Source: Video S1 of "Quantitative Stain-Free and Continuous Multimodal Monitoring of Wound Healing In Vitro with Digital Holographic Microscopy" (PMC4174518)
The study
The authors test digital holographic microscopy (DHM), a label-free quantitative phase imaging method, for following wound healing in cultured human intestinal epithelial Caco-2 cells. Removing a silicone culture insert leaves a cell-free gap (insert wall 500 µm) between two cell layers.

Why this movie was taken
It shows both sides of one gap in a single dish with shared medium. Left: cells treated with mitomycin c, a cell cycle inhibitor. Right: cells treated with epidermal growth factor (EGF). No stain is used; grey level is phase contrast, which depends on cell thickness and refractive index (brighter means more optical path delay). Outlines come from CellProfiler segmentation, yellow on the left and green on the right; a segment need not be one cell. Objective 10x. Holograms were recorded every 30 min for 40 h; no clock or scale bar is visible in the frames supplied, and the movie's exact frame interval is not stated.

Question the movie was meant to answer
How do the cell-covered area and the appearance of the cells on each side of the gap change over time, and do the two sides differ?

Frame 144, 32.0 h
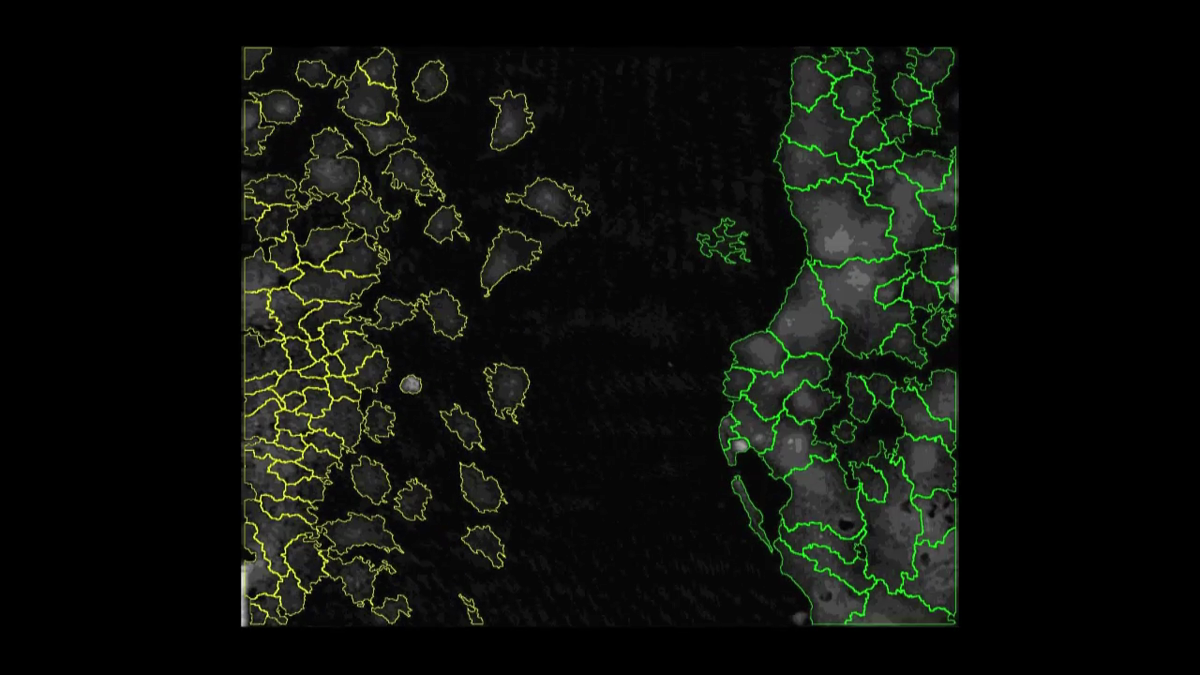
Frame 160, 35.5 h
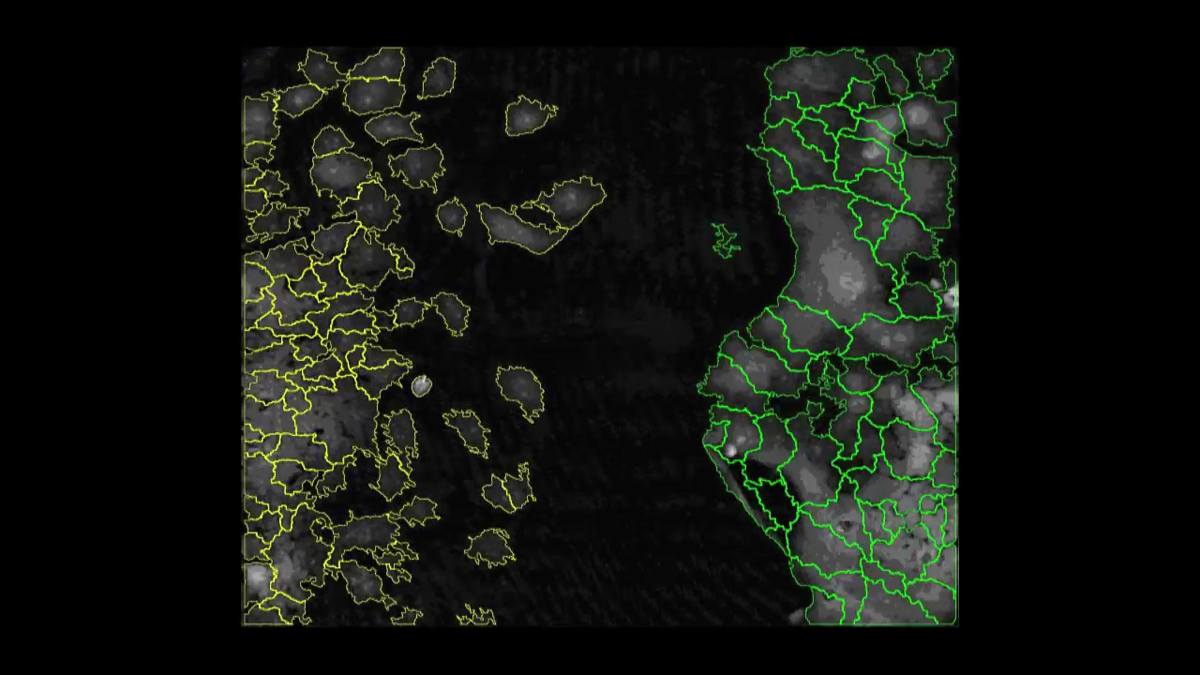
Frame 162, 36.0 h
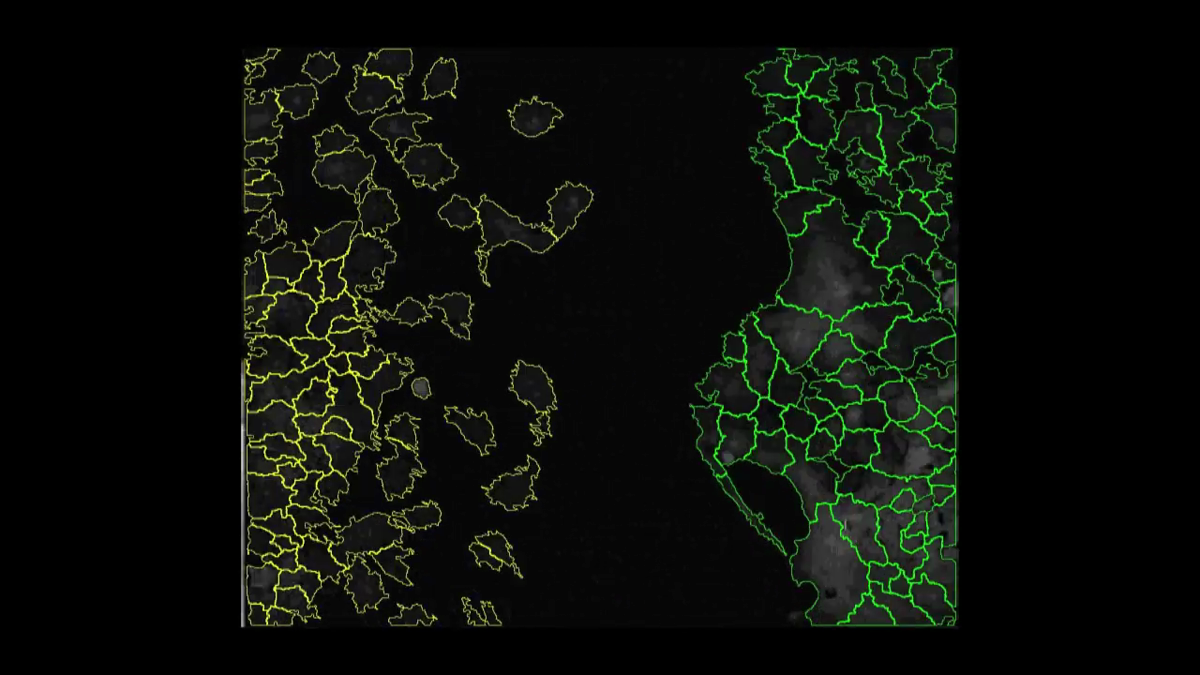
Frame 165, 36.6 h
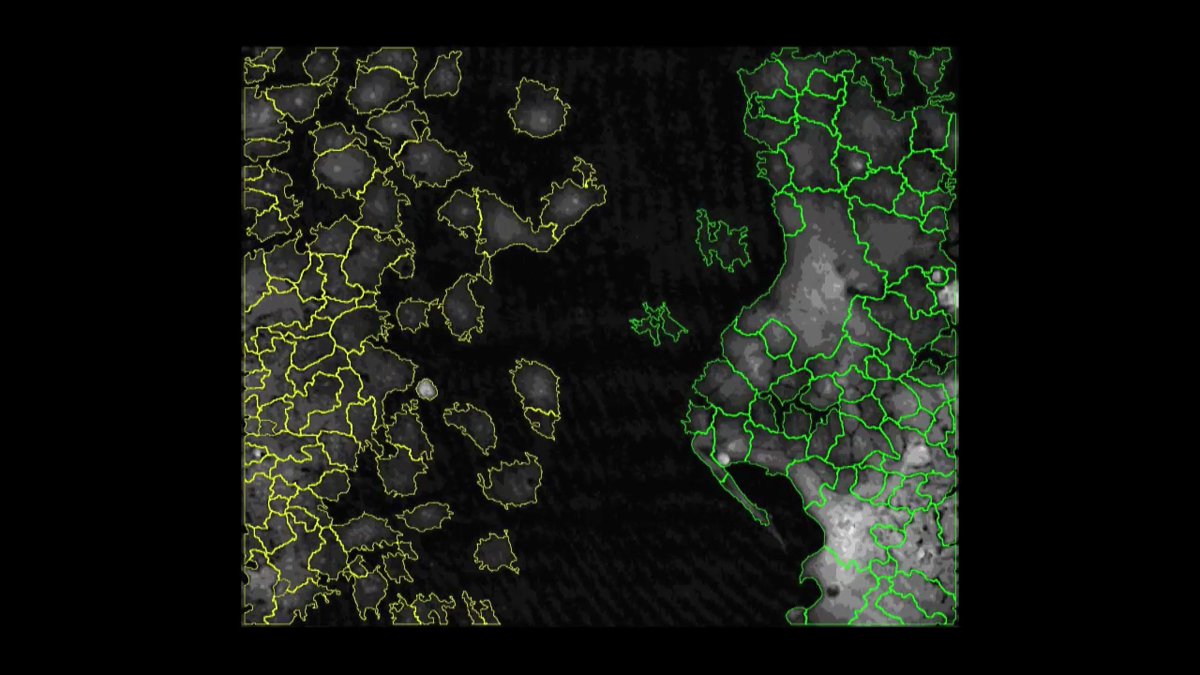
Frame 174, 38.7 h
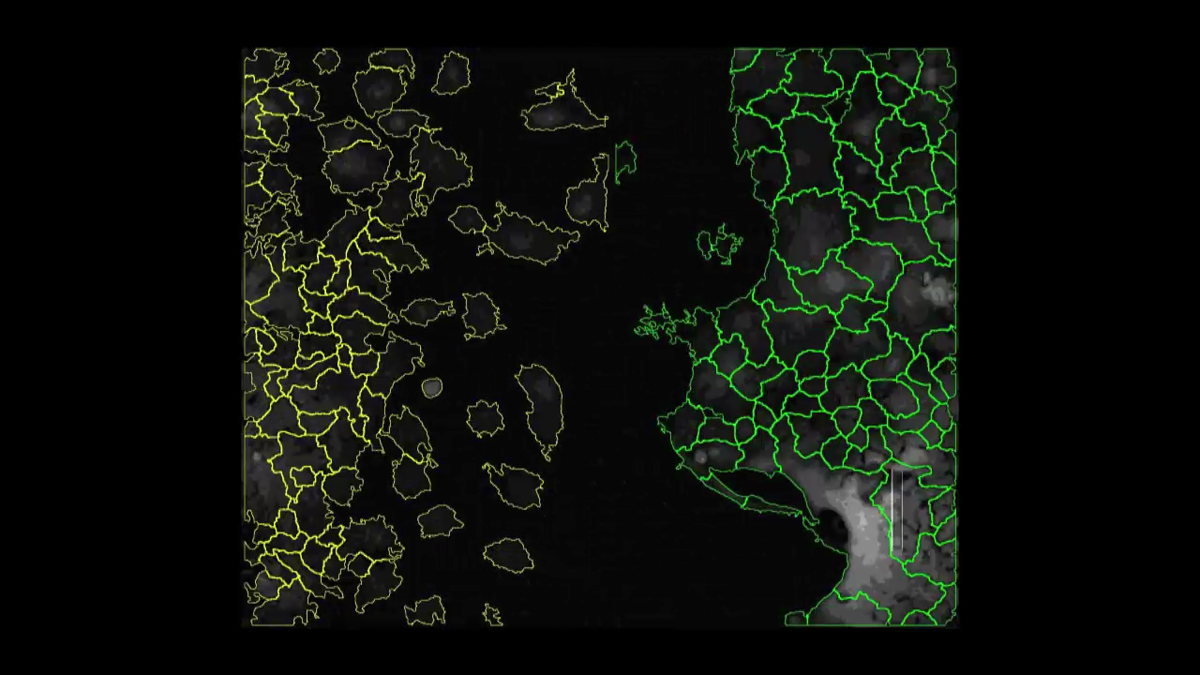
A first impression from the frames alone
One stretch of the EGF-treated sheet reverses: it thins forward, then retreats and heaps up while the neighbouring front advances. Seen: the lower front advances as a convex edge by 19.9 h, stalls, then draws back from about 32 h and becomes a tall mass with a smooth concave edge by 40.0 h. The adjoining projection keeps advancing. Established: epithelial sheets can retract from a substrate when contractility outweighs adhesion (active dewetting). Inference: this could be local dewetting in a sheet under EGF, so a monotonic closure rate would hide two opposite behaviours. Retreat begins before the marginal bridge releases, which argues against bridge recoil as the trigger. Part of the final thickness may be phase error or rescaling.

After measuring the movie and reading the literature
Part of a healing cell sheet pulls back
In one filmed dish, one stretch of a growth-factor-treated gut cell sheet crept into a wound, stalled, and then pulled back by roughly 55 to 75 micrometres while the sheet beside it kept advancing; the cause was not tested.

What cannot be tested comes first. This file holds no force, myosin, adhesion or unscaled phase data and no untreated movie, so the cause of the event and any link to EGF are open. The one mass check possible went against simple compaction: summed signal in the lower box rose 1.3-1.4 fold within about an hour, which points to inflow, phase error or scaling.

What is seen is one event in one field. Of 37 rows along the EGF front, 9 adjoining rows moved back by more than 10 px after 30-33 h, while 25 advanced. The lower front reached its furthest point near 18-19 h, crept back at about 1 px/h, then retreated at 10-16 px/h after 33-35 h, 60-80 px in all; the raw kymograph agrees. The first reader's start, 32 h, is late. The same detector shows row 440 advancing to the end. Debris and the upper sheet moved only 1-2 px meanwhile, so the image did not drift. Total EGF area still rose, so an area curve would indeed hide the reversal.

The shape suggests a sheet under tension peeling off its support: smooth arcs hang between points that hold, and when one cusp disappears a single arc remains. One vacuole near the edge moved 16 px inward. But that is a single tracer; a deeper patch gave no reliable motion, and another vacuole stayed fixed during the slow creep, which may be no more than the rim drawing in. Dewetting-like retraction remains the best explanation, at about 60%.

The marginal bridge attached near 31 h, too late to start the retreat. Its release between 36.0 and 36.6 h coincides with a jump of the edge, so it may have sped it up.

Heaping is less secure. The bright mass appears in the paper's unsegmented image, but bars and dark holes typical of unwrapping faults and frame-by-frame scaling leave the thickness unknown.

Video S2 shows no clear repeat. The paper prints the 20 h and 40 h states in Fig 2B without comment, and Figs 4-6 and Table S2 give totals, averaged rates and profiles. Cultures were serum-deprived and then kept in HEPES medium, so late adhesion failure is possible. Spreading followed by active dewetting into a thick rim is already described for other monolayers, as reviewed in PMC11378474, and tense sheets are known to retract. What remains new is this local instance in a Caco-2 wound edge, with a warning about averaged closure curves.

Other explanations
1. Recoil when the marginal bridge releases: about 15% as main cause, plausible as accelerator. For: bridge joins the lower front at about 31-36 h and is free at 36.6 h (frame 165), when several rows jump 12-28 px within about 1 h. Against: slow retreat began ~12 h before it attached, the fitted break precedes release in 4 of 4 rows 530-575 (33.4-35.4 h), and retreat continued afterwards. The first reader's dismissal holds for the slow phase and is too strong for the fast one.
2. Phase-unwrapping, fringe or scaling artefact: about 5% for the edge, about 50% that it inflates the thickness. For: white bars at frames 174 and 179, mottled dark holes, signal up 1.3-1.4 fold in 1 h, moving fringes, auto-scaling. Against, for the edge: progressive over many holograms, and in the raw image of Fig 2B.
3. Cell death or loss at the front: about 5-10%. Against: signal rises and no debris appears; but integrated signal is unreliable here, so not excluded.
4. Late failure of adhesion in the culture (24 h serum deprivation, then 40 h in HEPES-buffered medium): about 10% as main cause, and compatible with the best explanation. Against: 25 of 37 rows still advance.
5. Rim withdrawal without movement of the sheet: about 5-10% overall, more likely for the slow phase (fixed vacuole).
6. Thin cells left on the vacated ground: none above gap level except a faint patch at frames 174-179; anything below fringe noise would be missed.

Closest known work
PMC11378474 (opened; a review): reports that Perez-Gonzalez et al. saw E-cadherin-inducible MDA-MB-231 monolayers on collagen spread within 24 h, then actively dewet over the next 36 h into a 3D rim; and passive dewetting of S-180 sheets. Same: advance then retreat with a thickened edge over similar hours. Differs: other cells, islands or non-adhesive ground, forces measured. The primary papers were not found or opened.
PMC3167843 (passages read): an epithelial sheet retracts over many cell diameters after trypsin cutting or local loss of contractility. Same: stored tension gives retraction. Differs: imposed from outside, within minutes.
PMC13290391 (abstract passage read): HB-EGF raises edge traction and bulk stress in competition, with faster closure. Differs: no reversal in what I read.
PMC4510701, PMC12527913 (search abstracts only): concave edges and actin cables in gap closure.
Left as new: one instance of a single stretch of an EGF-treated Caco-2 wound edge reversing beside an advancing stretch.

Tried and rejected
Two earlier edge detectors failed in low-gain or patchy frames and were discarded for a check. Integrated grey as a conservation test: rejected as unreliable. Whole-image drift: rejected by patch tracking. My first report said the fringes shift opposite to the vacuole; the sign check in a check shows they shift the same way, so that argument is withdrawn and replaced by debris and sheet patches. My claim that brightening precedes the fast retreat is withdrawn: they coincide. The a check vacuole track jumped to other features in several frames and is superseded by a check. Onset at 32 h: rejected. A second retreat at the near edge of Video S2: too noisy to count. Searches for Caco-2 sheet retraction, delamination or dewetting: no direct match.

